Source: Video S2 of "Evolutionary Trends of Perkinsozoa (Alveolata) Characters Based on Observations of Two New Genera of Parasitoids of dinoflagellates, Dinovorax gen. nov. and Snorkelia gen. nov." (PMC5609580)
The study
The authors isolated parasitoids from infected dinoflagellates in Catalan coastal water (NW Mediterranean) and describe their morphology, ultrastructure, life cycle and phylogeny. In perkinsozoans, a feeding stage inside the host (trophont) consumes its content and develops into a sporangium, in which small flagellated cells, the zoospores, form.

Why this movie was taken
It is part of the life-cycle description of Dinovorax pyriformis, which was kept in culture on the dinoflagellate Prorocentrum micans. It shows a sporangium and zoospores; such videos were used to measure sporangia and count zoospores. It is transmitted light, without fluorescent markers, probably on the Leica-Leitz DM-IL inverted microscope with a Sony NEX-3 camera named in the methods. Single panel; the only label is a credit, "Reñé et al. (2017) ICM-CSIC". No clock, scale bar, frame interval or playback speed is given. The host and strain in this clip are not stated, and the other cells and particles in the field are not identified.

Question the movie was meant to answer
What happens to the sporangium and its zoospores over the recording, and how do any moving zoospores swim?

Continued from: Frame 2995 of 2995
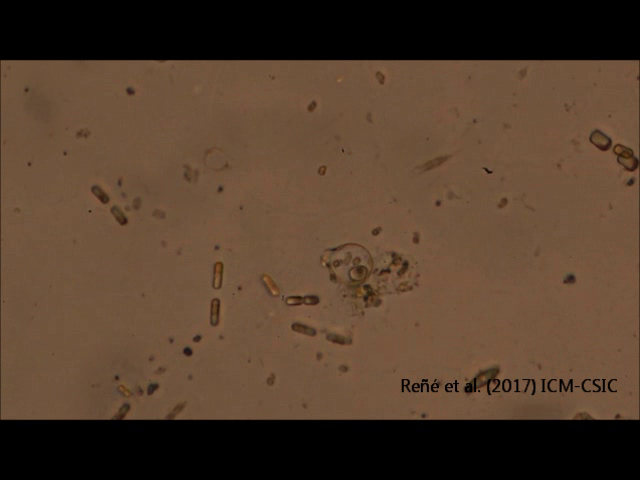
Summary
A perkinsozoan sporangium turns one consumed dinoflagellate into many dispersing zoospores. This one begins as a full, pear-shaped body with a rigid wall and a short neck, its contents already divided. The first zoospore emerges from the neck between about frames 181 and 216, a second between 236 and 256, and a third near frames 336 to 346. All three linger at the mouth, turning.

Release then continues one cell at a time. About ten cells are outside by frame 535 and about twenty near frame 913; the crowd then thins as they swim off. Inside, the packed brood shows no clear movement before release, but the remaining cells stir vigorously from frame 913 onward, once there is space. Exits come about one per forty frames from 1669 to 2311, four between 2311 and 2689, and none afterward. About three zoospores remain beside a large round body. The wall keeps its size throughout, which argues against expulsion by collapse.

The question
The movie answers the first part clearly: the sporangium empties through its neck, almost completely. Single cells are seen to enter the neck, lie lengthwise between its lips and come free, early (frames 201–256) and late (for example 2266, 2461, 2531 and 2631).

It answers the swimming part partly. Zoospores turn repeatedly between bean-shaped side-on and ring-like end-on views and follow irregular, looping paths in three dimensions, while the diatom-like cells stay still. Isolated cells move about a third of a body length in five frames at frames 535–913 and about two thirds after frame 2311. Flagella, beat and turning sense are not resolved. Without a frame interval or scale bar, absolute speed and the duration of discharge cannot be given.

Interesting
1. A dark core sits near the centre of the packed brood from the start, then moves to the wall as its neighbours leave (frames 1291–1999) and remains as a large round body. It is probably a residual body, as in *Maranthos nigrum*, where zoospores form around a central body (PMC8375308); a failed cell or vacuole is possible. I am fairly sure it persists, less sure what it is. DNA and membrane staining or electron microscopy would test this.

2. Zoospores crowd at the mouth early but clear it quickly later, although they emerge at a similar rate. Movement outside and inside the sporangium increases over the same period, so the early crowd probably reflects slow swimming at first; loss of sticky residual material at the mouth is an alternative. The change is fairly certain, its cause is a guess. High-speed tracking with flagella resolved, plus mucilage staining, would separate these.

3. The last zoospores enter the neck and turn back at least four times (frames 2820–2946), as others did near frame 2216. Exit probably depends on chance encounters in the right orientation, but weak cells could also delay it, as could a small crawling body that moves from a diatom-like cell to the sporangium's lower lip. I am moderately confident. Tracking could compare exit rate with cell number, orientation at the neck and neck width across many sporangia.

